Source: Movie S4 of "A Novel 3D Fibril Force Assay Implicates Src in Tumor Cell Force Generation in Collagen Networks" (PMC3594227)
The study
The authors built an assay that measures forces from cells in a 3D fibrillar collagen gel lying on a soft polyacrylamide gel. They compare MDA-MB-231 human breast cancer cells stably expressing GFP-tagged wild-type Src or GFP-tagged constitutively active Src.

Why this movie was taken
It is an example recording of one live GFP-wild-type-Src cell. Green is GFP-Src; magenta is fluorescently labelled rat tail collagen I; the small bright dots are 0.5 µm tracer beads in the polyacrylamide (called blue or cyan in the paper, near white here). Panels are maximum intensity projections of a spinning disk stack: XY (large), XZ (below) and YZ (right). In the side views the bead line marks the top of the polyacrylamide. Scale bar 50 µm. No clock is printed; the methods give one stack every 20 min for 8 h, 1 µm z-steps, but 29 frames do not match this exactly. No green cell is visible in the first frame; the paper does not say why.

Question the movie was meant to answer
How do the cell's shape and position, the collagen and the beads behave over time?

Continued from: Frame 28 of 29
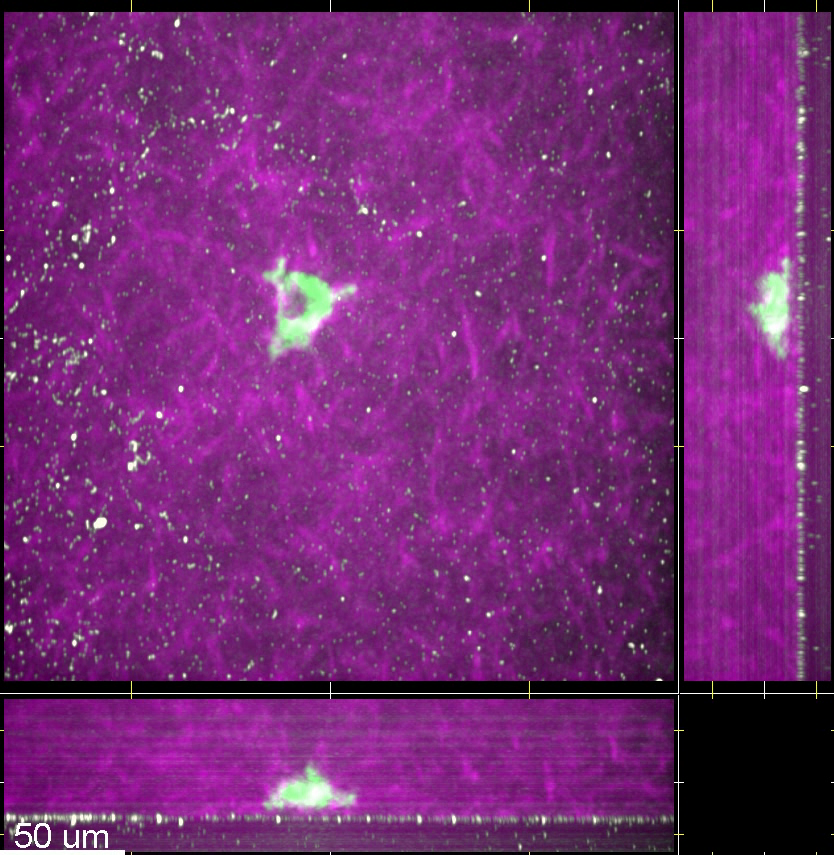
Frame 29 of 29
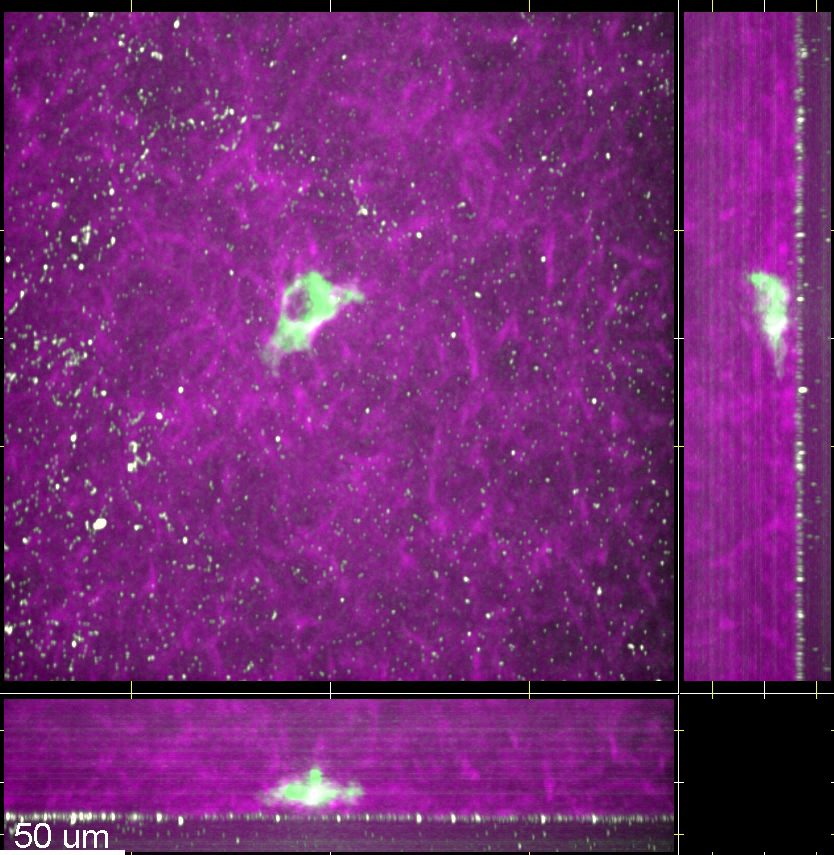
The cell has resolved its multipolar shape back toward a two-ended one. It withdrew the forked process completely within one interval, leaving a smooth edge, and bead displacement on that side halved to about 0.15 µm, so the fork's hold was brief. The flank process survived and thickened, although it now lies slightly higher above the polyacrylamide and beads beyond it are hardly displaced. The lower end put out a faint, frayed extension of roughly 6 µm. Actin assembly probably drives this regrowth, while actomyosin draws in the failed process. A GFP-rich knob now rises from the rounded end into the upper gel. It could be the earlier peak displaced, or a new protrusion or bleb.

The oval dim compartment is still close to where it began, so the whole recording shows persistent shape change without net migration. The cell is nevertheless still pulling: beads around it lie 0.2 to 0.3 µm inward of their first-frame positions, and collagen beside it has moved in by about 0.4 µm. Traction that keeps changing direction, through holds that keep failing, could explain why the body goes nowhere.

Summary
This breast cancer cell sits in fibrillar collagen just above an elastic polyacrylamide layer and pulls on both, without migrating. Known biology suggests integrin adhesions grip fibrils, actomyosin pulls on them, and Src tunes adhesion turnover; none of these was imaged except GFP-Src. The first frame has no cell and a relaxed bead layer, so it is probably the force-free reference. Times therefore count from frame 2 at 20 min per frame; they run past the stated 8 h and are approximate.

The cell first appears polarised (frame 2), inside a collagen hollow already present in frame 1. It lost, regrew and again lost its lower process, rounding up by frame 8 (2 h), then repolarised by frame 9 (2.3 h). Its main extension switched to the upper end by frame 13 (3.7 h), back by frame 17 (5 h), and up again as a spindle by frame 20 (6 h). It probed from both ends at frame 24 (7.3 h), was briefly multipolar at frame 28 (8.7 h), and ended with flank and lower processes (frame 29, 9 h).

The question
The movie answers this largely. Shape: protrusions repeatedly form and withdraw, often within one interval. Position: there is no net migration, because the dim, probably nuclear compartment stays within about 5 µm. Beads: with common drift removed, those near the cell are always displaced toward it relative to frame 1, by 0.1 to 0.3 µm on average and up to about 0.8 µm locally, as the study's own displacement maps of this cell also show. The shift is too small to see by eye. Displacement below the lower process rises and falls with that process: about 0.5 µm when long (frames 2, 4, 5, 9), below 0.1 µm after retraction (frames 3, 11) or when it turned into a hook (frame 16). Collagen: fibrils within about 45 µm creep inward by roughly 0.4 µm, relaxing partly when the process lets go; the larger pattern is unchanged. In other work, MDA-MB-231 cells in collagen also show large swings in strain energy (PMC3316584). Turning displacement into force needs the gel stiffness, and one wild-type-Src cell cannot show what activated Src does.

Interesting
1. The lower process carries much of the load to the polyacrylamide, and changes in its length track changes in local bead displacement. An exception is frame 27, where displacement more than doubled to about 0.4 µm at nearly constant length, then fell as the process retracted in frame 28. The link is fairly certain; that tension broke the hold is a guess. Imaging adhesions and beads every minute, with and without myosin II inhibition, would show whether tension peaks before release.

2. The cell repeatedly regrows its lower process along nearly the same path (frames 2, 5, 9, 15, 24). A collagen track or lasting internal polarity could guide it. Reuse is fairly certain, its cause is not. Laser-cutting fibrils along the path or protease inhibition would test the track.

3. A cell-shaped collagen hollow is present in frame 1, when the beads are relaxed. If that frame was taken with the cell gone, the hollow is permanent remodelling; traction can deform collagen irreversibly within minutes (PMC6472805). When the frame was taken is not shown, so this is a moderate guess. Imaging from seeding through cell removal would separate elastic from lasting change.

